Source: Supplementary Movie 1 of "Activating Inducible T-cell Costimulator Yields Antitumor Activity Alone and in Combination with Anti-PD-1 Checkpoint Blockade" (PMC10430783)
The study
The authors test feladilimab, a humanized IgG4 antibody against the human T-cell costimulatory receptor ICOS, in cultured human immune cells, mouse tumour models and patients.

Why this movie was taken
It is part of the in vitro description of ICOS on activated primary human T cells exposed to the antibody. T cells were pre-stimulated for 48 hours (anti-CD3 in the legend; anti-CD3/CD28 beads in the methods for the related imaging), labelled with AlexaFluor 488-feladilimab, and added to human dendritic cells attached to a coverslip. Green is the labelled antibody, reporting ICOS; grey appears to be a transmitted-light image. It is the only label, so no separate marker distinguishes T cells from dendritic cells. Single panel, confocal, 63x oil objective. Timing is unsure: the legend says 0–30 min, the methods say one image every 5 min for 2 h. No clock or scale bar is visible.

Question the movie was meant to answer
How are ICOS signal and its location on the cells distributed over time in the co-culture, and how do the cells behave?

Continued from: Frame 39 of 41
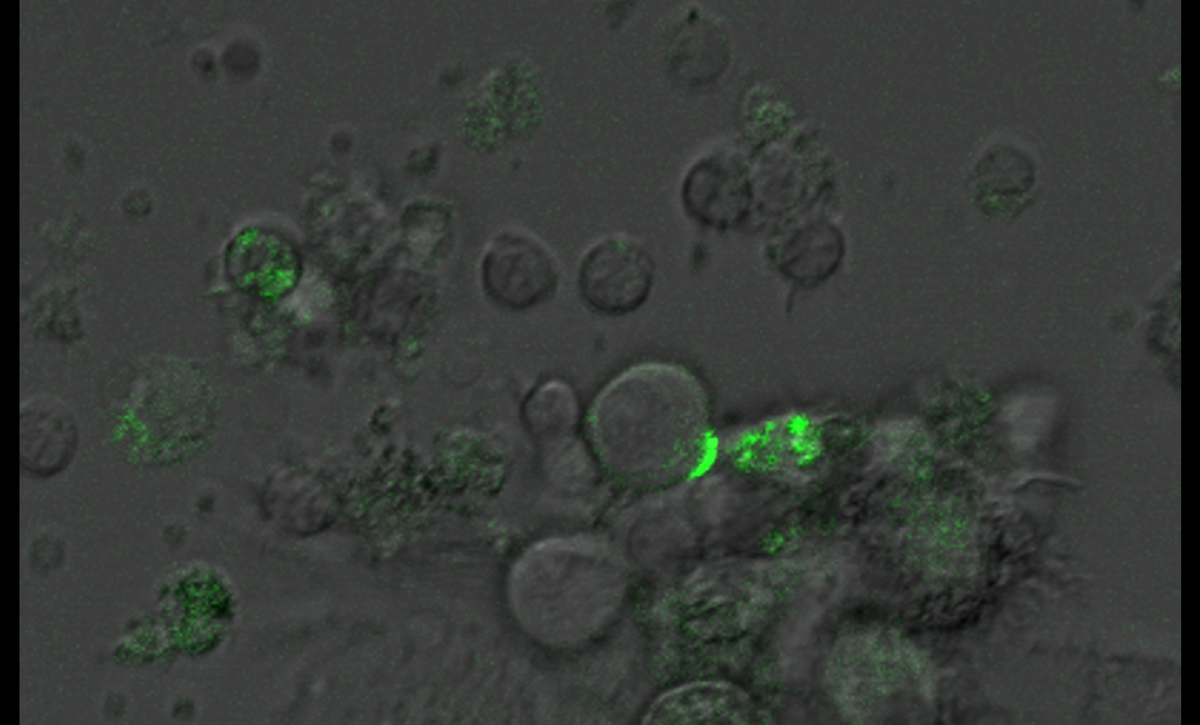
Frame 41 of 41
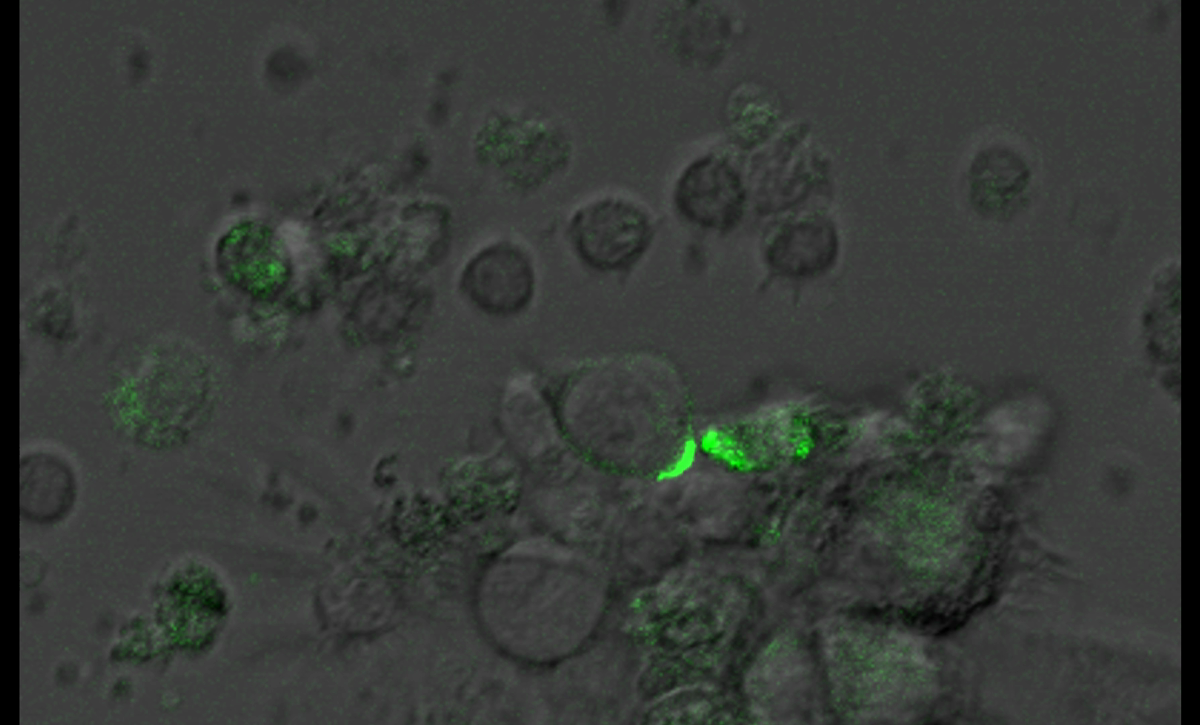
The blast ends the movie with its ICOS still in one surface cap, whose length is unchanged and whose upper end now lies across a very narrow gap from the clumped cell's tip. The dense ICOS at that tip repeats the pattern seen at two earlier focal levels, so it is probably a fixed part of that cell cut at this plane, not receptor moved there again. The gap is narrower than when this level was last in view, about a thirtieth of a blast diameter instead of a fifth, so the two cells did come closer. The clumped cell has been travelling with the granular aggregate behind it, and passive carriage explains the approach as well as attraction does. Most of the cap lies below the tip, so a stable synapse remains unproven.

Cap persistence through rounding, crawling and changing neighbours best fits antibody-crosslinked receptor held by cortical actin. The round cell beside the cluster keeps its coarse clumps, where surface patching and uptake remain indistinguishable. Many cells stay barely labelled, so ICOS expression remains uneven.

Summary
Stimulated T cells raise ICOS unevenly. Bivalent feladilimab can crosslink it, and cortical actin can sweep linked receptor to one pole; ICOS-ligand or Fc receptors could also concentrate it at contacts. Sixteen of the 41 frames repeat the image before them, leaving 25 distinct images. That is exactly the methods' schedule of one image every 5 minutes for 2 hours, so those times are used here; the legend's 30 minutes would make everything four times faster.

The large blast began with a nearly continuous ICOS rim (frame 1), which was beaded by frame 4 (10 minutes), patched by frame 6 (15 minutes) and capped by frame 9 (25 minutes). A second positive cell beside the cluster probably went from rim to dense spot over the same period. The blast then elongated with a crescent at one end (frame 11, 30 minutes). From frames 14 to 26 (40–75 minutes) dense ICOS lay at changing cell boundaries, where two T cells may have been confused. After separating (frame 27, 80 minutes) the probable blast carried nearly all the dense label, and it kept one cap, close to a clumped cell, to the end (120 minutes). Meanwhile weakly labelled cells crawled and the cluster loosened. Granular, probably dendritic, cells stayed diffusely speckled, and the granular aggregate moved about one blast diameter toward the others while the trio of small cells stayed in place.

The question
Partly answered. ICOS changed from a surface rim (frame 1) to patches and a cap (frames 6–11), then to dense bands or crescents, sometimes at cell boundaries (frames 14, 19, 41). The cells were mobile, changed shape and formed changing contacts. Label stayed uneven between cells, and the blast's interior stayed mostly unlabelled, giving little evidence of bulk uptake in that cell over the movie. The clumped cell differed: its clumps kept one arrangement from frame 22 to frame 39 (50 minutes), so apparent shifts of its signal came from changes of focal level.

The movie does not show that ICOS was recruited to T cell–dendritic cell synapses: the cap formed before a clear contact, cell types are unmarked, and focus shifts and 5-minute sampling make tracking uncertain. Without a control antibody, it cannot separate antibody-driven clustering from normal ICOS polarity. Total ICOS was not measured, and saturated caps and single planes prevent it.

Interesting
First, the cap formed without a visible partner and was present through later shape changes (frames 9–11, 27, 41), and a second cell probably condensed its ICOS at the same time. Antibody crosslinking plus cortical flow could explain this. I am moderately confident, given the uncertain tracking. Compare monovalent Fab with whole antibody, with and without actin or myosin inhibitors, in T cells alone.

Second, the capped pole may be a uropod: the blast was elongated at frame 11, and at frames 24–27 a clump joined to it by a narrow bridge seemed to be drawn back into it, but its travel direction was inconsistent. This could mean ICOS sorts with rear adhesion proteins; in other human T cells, chemokine gathers PSGL-1 into a uropod cap that depends on ezrin-family proteins (PMC3619129). Confidence is low. Co-label CD44 or phospho-ERM and track cells in three dimensions.

Third, a dim labelled body was left behind by the probable blast at frame 27, and the clumped cell may hold antibody in fixed vesicles. These could reflect shedding or trogocytosis and Fc-mediated uptake, or autofluorescent granules in the clumped cell. Its approach to the blast's cap by frame 41 may be passive carriage with the aggregate. Confidence is low. Mix T cells with differently dyed membranes, add a dendritic marker and an unlabelled control, take image stacks, and compare ICOS-ligand blockade, Fc-receptor blockade and Fab.

